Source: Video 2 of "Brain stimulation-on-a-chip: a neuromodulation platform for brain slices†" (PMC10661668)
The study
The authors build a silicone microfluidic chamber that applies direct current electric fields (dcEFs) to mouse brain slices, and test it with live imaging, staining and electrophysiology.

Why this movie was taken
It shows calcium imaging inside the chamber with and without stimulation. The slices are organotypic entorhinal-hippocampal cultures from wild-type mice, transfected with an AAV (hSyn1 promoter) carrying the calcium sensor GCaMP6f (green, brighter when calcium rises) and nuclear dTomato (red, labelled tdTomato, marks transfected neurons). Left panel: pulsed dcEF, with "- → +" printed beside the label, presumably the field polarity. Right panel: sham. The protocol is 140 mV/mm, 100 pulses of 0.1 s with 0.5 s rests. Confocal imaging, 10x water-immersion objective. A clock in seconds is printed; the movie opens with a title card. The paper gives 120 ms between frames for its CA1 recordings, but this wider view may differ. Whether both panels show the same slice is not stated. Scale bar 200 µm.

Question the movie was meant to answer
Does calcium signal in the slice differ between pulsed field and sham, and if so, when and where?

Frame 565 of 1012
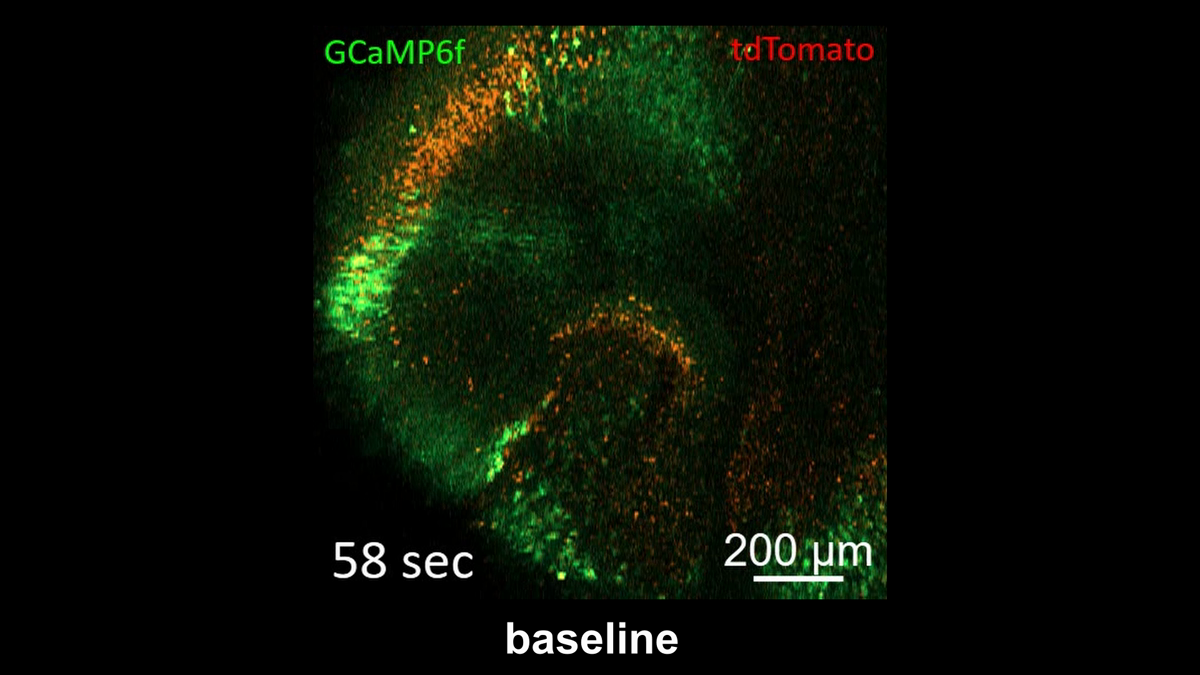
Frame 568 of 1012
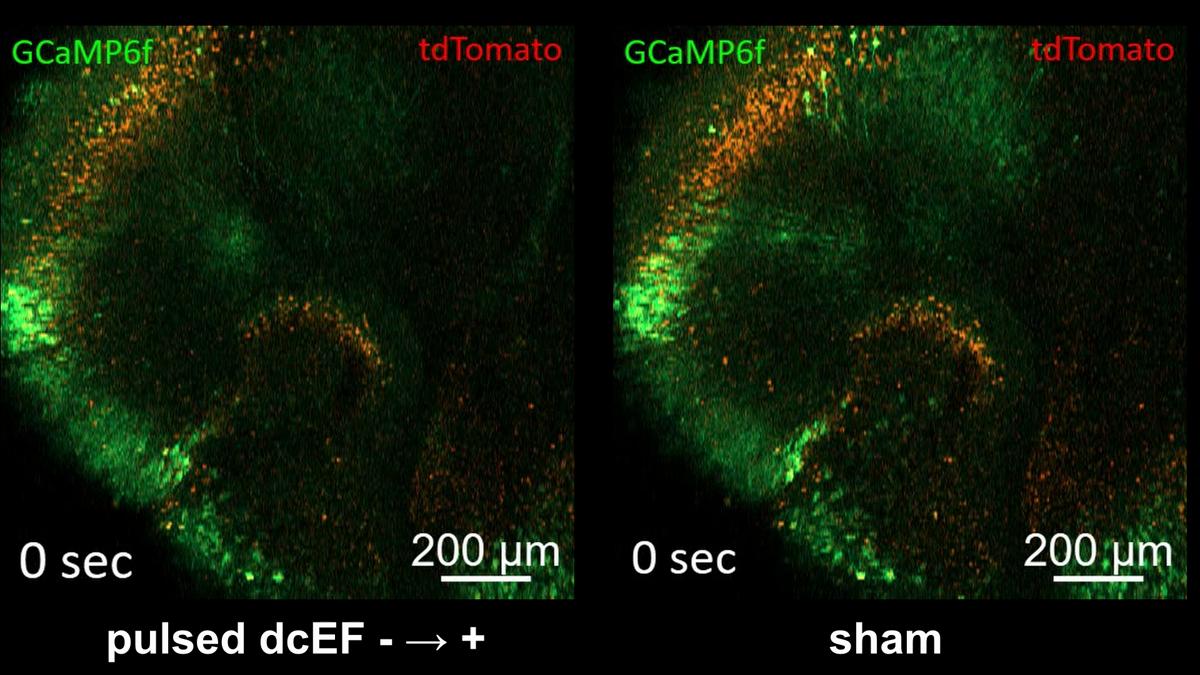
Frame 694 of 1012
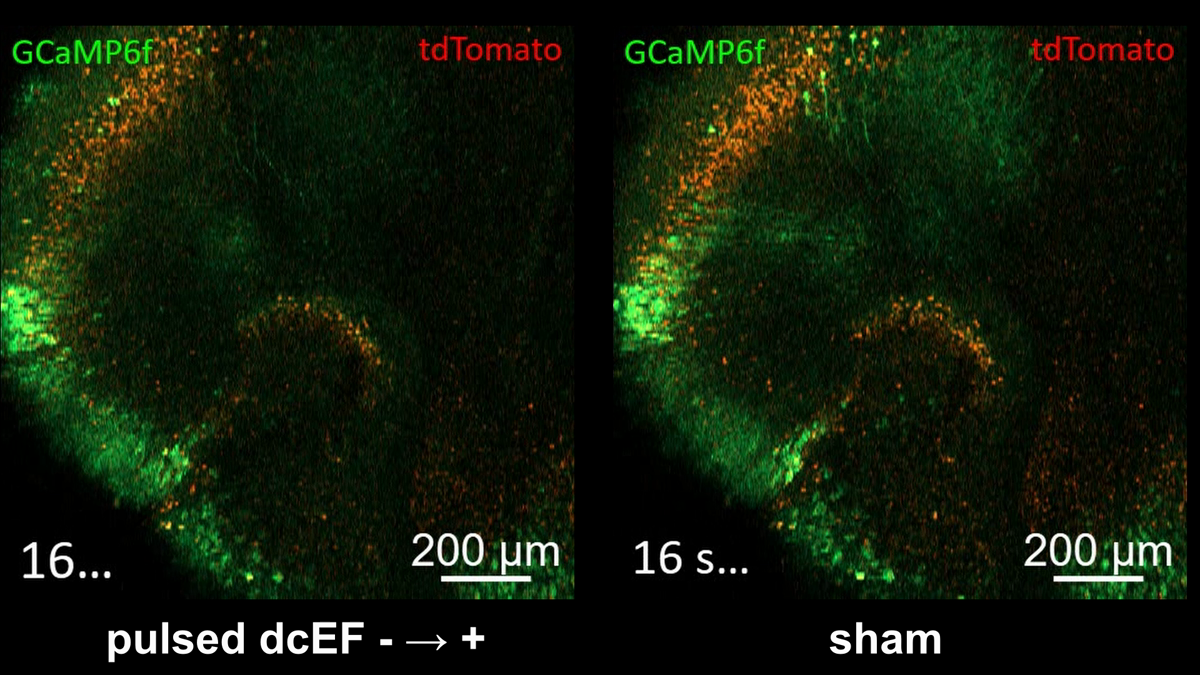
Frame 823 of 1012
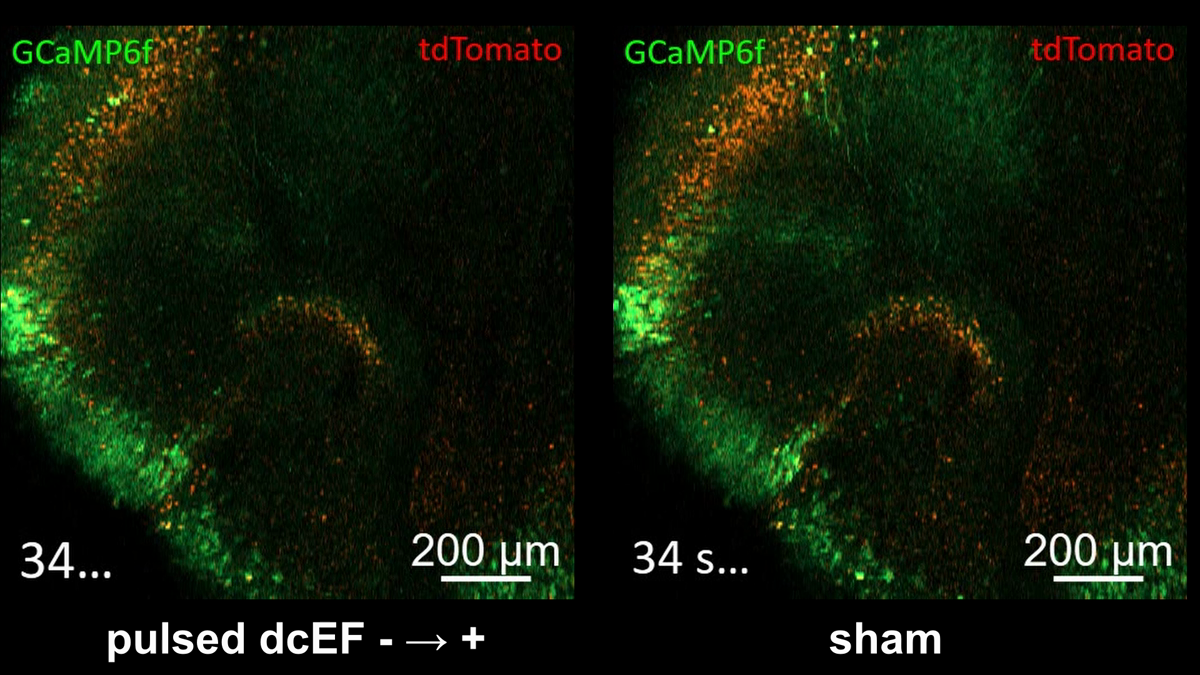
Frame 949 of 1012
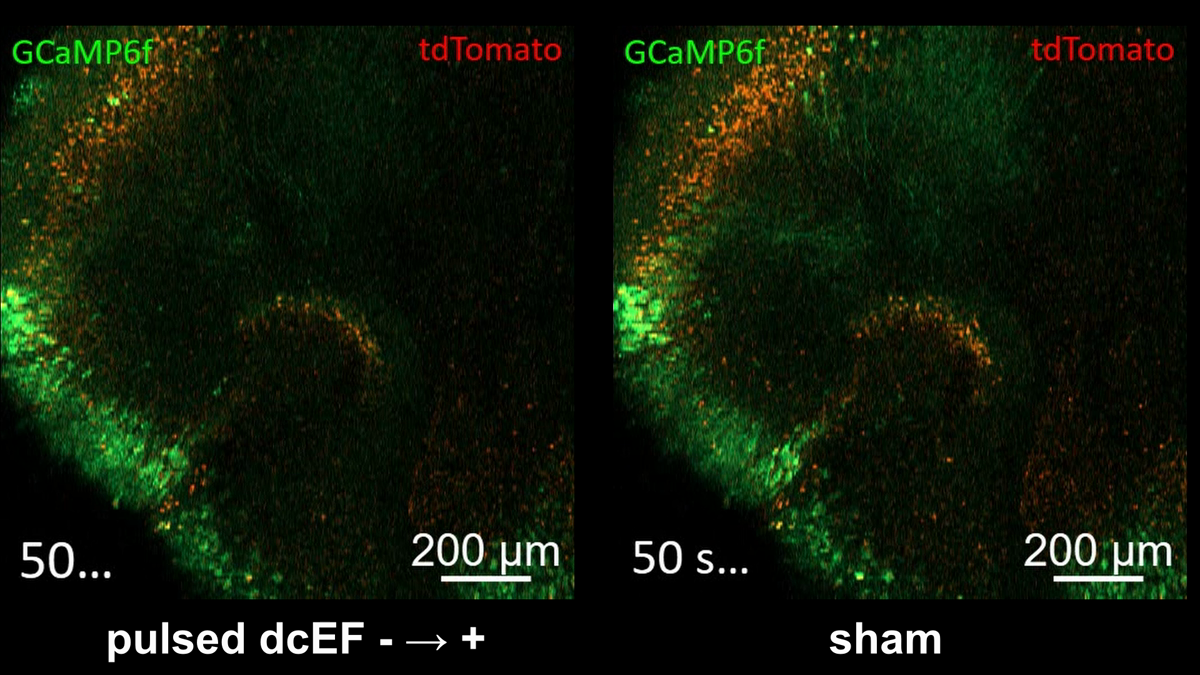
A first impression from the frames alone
Flash clusters and alternate-image flashes may be a sampling beat between scanning and a steady response to every pulse. From the notes: images are about 0.63 s apart and pulses probably 0.6 s apart. Those two values alone predict a beat of roughly 12 to 13 s. The observed clusters (0 to 15, 23 to 25, 31 to 33, 43 to 46 s) are spaced on that order but not evenly. The patch and strip also share part of their height in the image, so a raster scan would cross them at nearly the same time and could make them look synchronous. Inferred: tissue answering every pulse identically could look clustered, so fatigue, alternation and tight synchrony should not yet be taken as physiology. A simple beat does not readily explain flashes in every second image.

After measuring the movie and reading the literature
Slow scanning hides flashes, but pulses seem skipped
In one brain slice given electric pulses, slow line-by-line scanning makes calcium flashes look clustered, but timing recovered from the scan lines suggests 45 flashes in 58 seconds, about one every 1.2 seconds, which is fewer than one per pulse if pulses really came every 0.6 seconds as published; pulse times were not recorded in the movie.

When pulsed fields are applied to this culture, a deep dendritic patch near CA1 and a distant strip flash together, in clusters and often in every second image. The first reader suspected a beat between slow scanning and a tissue answering every pulse alike. That is half right. The decisive test, comparison with recorded pulse times, cannot be run: none are given.

The flashes are real in this one recording. The same event finder returns 45 events with pulses and none in sham or baseline, and the red channel shows no matching response. The image interval is 0.633 s.

The requested edge test worked. In 20 of 93 pulsed images a horizontal boundary separates dark rows above from lit rows below, against 1 of 93 in sham and 1 in baseline; red gave 4, all near the bottom. The boundary moves between images. Flashes that begin after the beam has passed the patch leave it dim: images 79 to 87 look quiet there yet are lit lower down. Part of the late silence and clustering is therefore sampling. Bright bottom rows followed by dark top rows imply an unseen gap.

A steady answer to every 0.6 s pulse still fails. It predicts slow drift over 18 images; the data reverse from one image to the next. Simulations through the same pipeline give short intervals, below 0.85 s, in about 90% of cases for identical responses, 49-61% with jittered latency, and 39-40% with random skipping. The data give 1 of 44. Only trains paced near 1.2 s match.

What sets that pace is untested. The tissue may answer every second pulse, the pulses may have come every 1.2 s, or the field may sustain a self-paced rhythm. Against strict every-second-pulse locking, coherence at 1.2 s is 0.40, where a simulated jittered clock gives 0.66-0.68. Shape-free folding finds no firm period either: the best, 1.22-1.25 s, barely passes chance in the patch and fails in the strip. Event times also depend on an assumed decay and scan geometry.

Patch and strip share rows, so same-row agreement is not made by the raster. Left and right edges differ by a median 26-53 ms, but correlate at only 0.25, so finer synchrony is not shown.

The source paper reports raised CA1 spike counts and one unmarked trace; Figs. S7, S8 and S12 add no pulse timing. What remains new is the timing reading, in one culture.

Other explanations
A. Pure beat with a steady response to every 0.6 s pulse. For: moving edges; sampling does hide flashes. Against: no lag-18 correlation; short-interval fraction 0.89-0.91 against 1 of 44; 3.4% fit. 0.03.
B. Response to every 0.6 s pulse with jittered latency or variable size. For: gives alternation up to 0.79 in a single run, so alternation alone is not decisive. Against: too many short intervals (0.43-0.61). 0.07.
C. Pulses 0.5 s apart (other reading of the interval). For: lag 2 is -0.9, a fast pattern. Against: the data have lag 2 of +0.50; short intervals 0.60-0.65. 0.03.
D. Pulses really delivered about every 1.2 s, each answered. For: mean 1.22 s; coherence 0.58 at 1.22-1.26 s. Against: stated protocol; 0.175 s spread needs large jitter. No trigger trace. 0.2.
E. Every second 0.6 s pulse answered. For: interval near 1.2 s; matches a check. Against: coherence at 1.18-1.22 s is 0.40, whereas a simulated 1.2 s clock with 0.15 s jitter gives 0.66-0.68. 0.3.
F. Self-paced rhythm under the field. For: simulated renewal trains match intervals and coherence. Against: absent from sham and baseline, so the field must still sustain it. 0.33. The data do not separate D, E and F.
G. Electrical pick-up, motion or focus. Against: local anatomy, no matching red response. 0.03.
H. Patch-strip synchrony made by the raster. Shared rows are read almost together, so same-row agreement is real; but edge correlation is only 0.25, so synchrony finer than about 50 ms is not shown.

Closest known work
Nearest: PMC10661668 (opened), the source. Same movie, raised CA1 spike counts. Left as new: response timing per pulse, the sampling effect, and the patch and strip.
PMC6593119 (opened, passages): population GCaMP6f in hippocampal slices rises in about 40 ms, decays in about 200 ms; supports reading row edges as onsets. No field pulses or slow raster.
PMC5567348 (opened, passages): stimulation triggers network bursts in dissociated cortical cultures. Related idea; the passages read do not report one response per two pulses.
PMC13289718 (abstract only): sequential row capture distorts scanned images of moving scenes; same sampling principle, applied to motion.
PMC7043026 (abstract only): fast line scanning to improve calcium event timing.
Eight searches found no report using sub-image timing to separate a beat from pulse skipping in field-stimulated slices; searching titles and abstracts cannot rule one out.

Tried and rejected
Folding over 0.25-3 s in six scan geometries: no decisive period. Choosing scan direction by continuity: neither is continuous; several geometries fit similarly. Free-amplitude pulse grids at 0.40-0.79 s: no preference for 0.60 s. Shape-free folding: 0.59-0.61 s gives 10% and 1.18-1.22 s 17% (patch), both below the shuffled 95th percentile (20%, 22%); 1.22-1.25 s gives 21% against 20% for the patch but 17% against 20% for the strip, so no period is firmly established. A 0.15 s decay splits single flashes in two (47 events, median interval 1.10 s), so event number depends on the assumed decay; 0.3 s was used. Coherence at 0.634 s equals the image interval and was discarded. A 0.3 s decay run crashed in a check and was repeated. Simulated every-second-pulse and self-paced trains show more large adjacent jumps (0.47-0.59) than the data (0.26), probably because real event size varies; not tested. A possible right-half lag was not pursued. The first baseline map failed for memory and was rerun.

